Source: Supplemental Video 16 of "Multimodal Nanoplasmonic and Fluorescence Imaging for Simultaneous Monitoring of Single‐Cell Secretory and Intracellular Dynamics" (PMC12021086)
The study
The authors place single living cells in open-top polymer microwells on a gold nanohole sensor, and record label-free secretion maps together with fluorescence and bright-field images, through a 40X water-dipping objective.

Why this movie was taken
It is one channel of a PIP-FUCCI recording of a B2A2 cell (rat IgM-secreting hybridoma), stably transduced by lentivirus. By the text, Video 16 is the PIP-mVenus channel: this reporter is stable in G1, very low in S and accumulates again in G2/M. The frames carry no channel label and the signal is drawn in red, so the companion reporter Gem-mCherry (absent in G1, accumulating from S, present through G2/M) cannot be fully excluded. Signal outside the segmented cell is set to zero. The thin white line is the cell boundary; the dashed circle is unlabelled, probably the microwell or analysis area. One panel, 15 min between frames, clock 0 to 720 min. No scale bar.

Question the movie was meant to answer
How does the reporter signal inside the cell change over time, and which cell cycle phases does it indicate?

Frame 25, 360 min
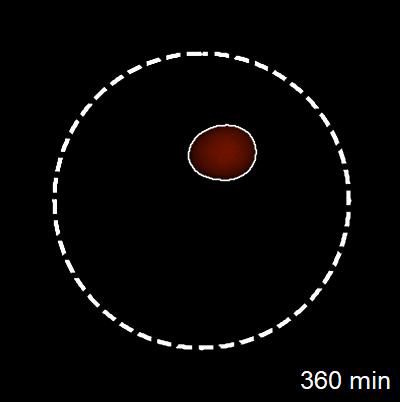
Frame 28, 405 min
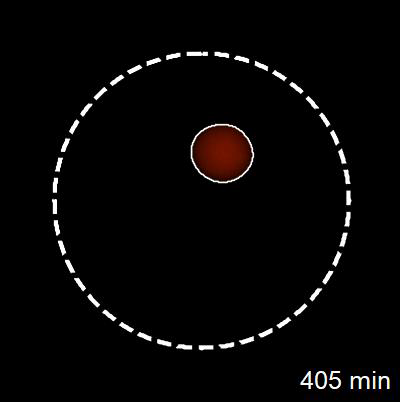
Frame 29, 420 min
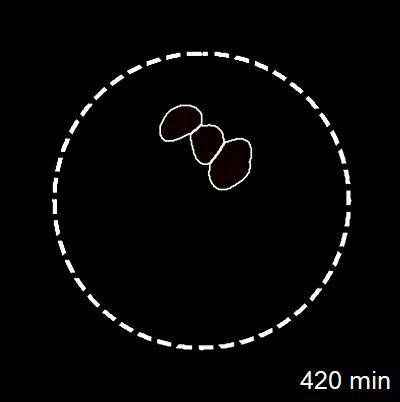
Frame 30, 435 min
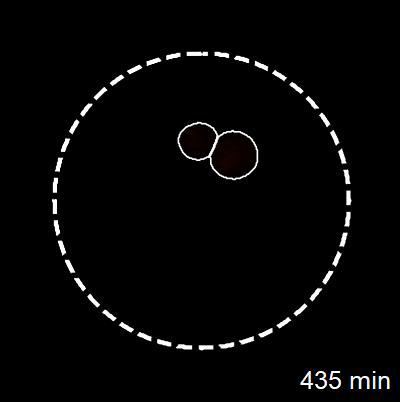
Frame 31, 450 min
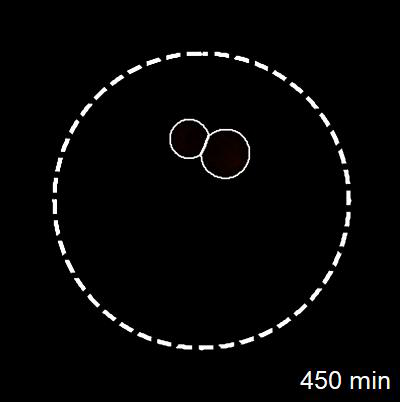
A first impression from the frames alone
A transient third body appears during division and is probably reabsorbed by one daughter within 15 minutes. Frames: at 420 min a chain of three touching bodies spans about two mother diameters; at 435 min only two rounded cells remain in a more compact pair. My rough outline-based volumes put the larger outer body plus the middle body close to the larger daughter at 435 min. Inference: the middle body was probably absorbed into that daughter. A large lobe from an unstable or overextended cortex, a tripolar division with one failed furrow, or a chromatin-free midzone compartment cut off by two furrows and then recovered are all possible. A double furrow that resolves this quickly is not explained by the background.

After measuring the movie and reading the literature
Dividing cell briefly forms extra lobes
In one frame of one hybridoma division the cell appears as a chain of three large lobes plus a small outer body, and fifteen minutes later only two unequal round daughters are visible; where the middle lobe went, and whether it was ever cut off, could not be tested.

In one frame (420 min) of the one hybridoma division available, the cell is outlined as three touching bodies; it is one cell at 405 min and two daughters at 435 min. The companion bright-field movie shows real cytoplasm in all three, and a fourth small body, about 17-19 px across, that was never segmented. The observation stands. The interpretation, that one daughter reabsorbed the middle body, cannot be decided.

The tests that went against my first reading come first. I had taken the middle body as a broad lobe of the larger daughter. A rim test on the bright-field image does not support a wide-open neck: beside the middle/lower line the image is darker than the interior on both sides (-16.4, -17.2), outside the range of the free edges and like the interface of the true daughters at 435 min (-14.1, -21.2). A constriction, a narrow-necked bleb or overlap in projection could each cause this, and the drawn line may contribute. The volume argument is also weak. Middle plus lower matches the larger daughter within 8% by one formula but exceeds it by 25-26% by two others, and the lower body alone is 14% short by the sphere formula. Only joining the middle to the upper lobe fails under every formula.

What is seen: several bulges at once, in the frame in which the reporter has collapsed (88 to about 13). The reporter follows Gem-mCherry in Figure 4, so this is mitotic exit (APC/C loss of geminin is established knowledge). All 20 bright-field frames from 435 to 720 min show two daughters and no third body of that size. One daughter is about twice the other, and the larger later shows one compact reporter-bright region, weak evidence against a tripolar division.

What is untested: cause, cytoplasmic continuity, retraction and destination. I favour bleb-like lobing at mitotic exit (about 60%), over a double constriction, a hidden body or a tripolar division. The only independent division opened, a CHO cell, had no large lobe (0 of 1) but one small bulge, so no frequency can be claimed.

The source paper reports the division but not this shape. Figure 4f's 7 h tile shows two cells, apparently the 435 min frame, and 4g,h plots two daughters. Figure 3's CHO division also shows two. Figures S11 and S12 could be read only as captions. The nearest paper opened, PMC8065111, describes transient anaphase blebs in control cells; PMC6933522 describes expansion and retraction. What remains new is only the lobe's size and position, in one cell and one frame: a modest case of a known kind.

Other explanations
1) Two real constrictions isolating a midzone compartment, later refused or reabsorbed (about 15%). For: optical edges at both interfaces. Against: nothing decisive; no label; the fourth body suggests general lobing.
2) Tripolar division with one failed furrow (about 10%). For: three lobes, edges at both interfaces, one daughter twice the other's volume. Against (weak): the larger daughter shows one compact reporter-bright region at 675-720 min.
3) Middle body slips over or under a daughter and persists, or is lost (about 12%). For: projected and outlined totals fall from 420 to 435 min except with the ellipsoid formula; lower alone is within -14% of the larger daughter on the sphere formula. Against: no third body in all 20 bright-field frames from 435 to 720 min; small dark granules or nubs at the smaller daughter (450, 630, 720 min) are much smaller than the lobe.
4) Separate cell or debris drifting in (about 2%): none nearby in the frames viewed at 375-405 min or after 420.
5) Pure segmentation or encoding artefact (about 1%): bright-field shows the lobes; background frame differences are normal.

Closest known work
Nearest opened: PMC8065111 (passages read): control dividing cells show more dynamic blebs at anaphase, mostly polar. It cites Sedzinski 2011 (not opened) for blebs relieving unequal pressure.
PMC6933522 (passages read): bleb expansion at anaphase then retraction; abnormal blebbing and furrow regression in CLIC1/4 knockouts.
Same: transient bulges around mitotic exit. Different: those are adherent cells with fast labelled imaging; here one unlabelled frame, a lobe of about a quarter of outlined volume lying between the outer bodies rather than at a pole, in a hybridoma. What is left as new: only the size and position of this lobe in one cell.
PMC9016623 (search abstract only): meeting furrows separate compartments in multinucleate Dictyostelium; nearest to rival 1. PMC8490981 (search abstract only): loss of polar actomyosin at anaphase. PMC5691081 opened, no match. My searches found no three-lobed hybridoma division.

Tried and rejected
My earlier claims that volumes close and that the middle/lower contact is a broad open neck: withdrawn after a check (match in one of three formulae; dark rim on both sides of the interface). Contact length as proof of continuity: rejected, true daughters share 29.5 px. Reporter level to assign the middle body: uninformative near the floor. Nuclear counting from Gem: only suggestive. Frame blending or duplication: no sign. Not runnable: labels, z-stack, faster sampling, PIP at 420 min, more B2A2 divisions.

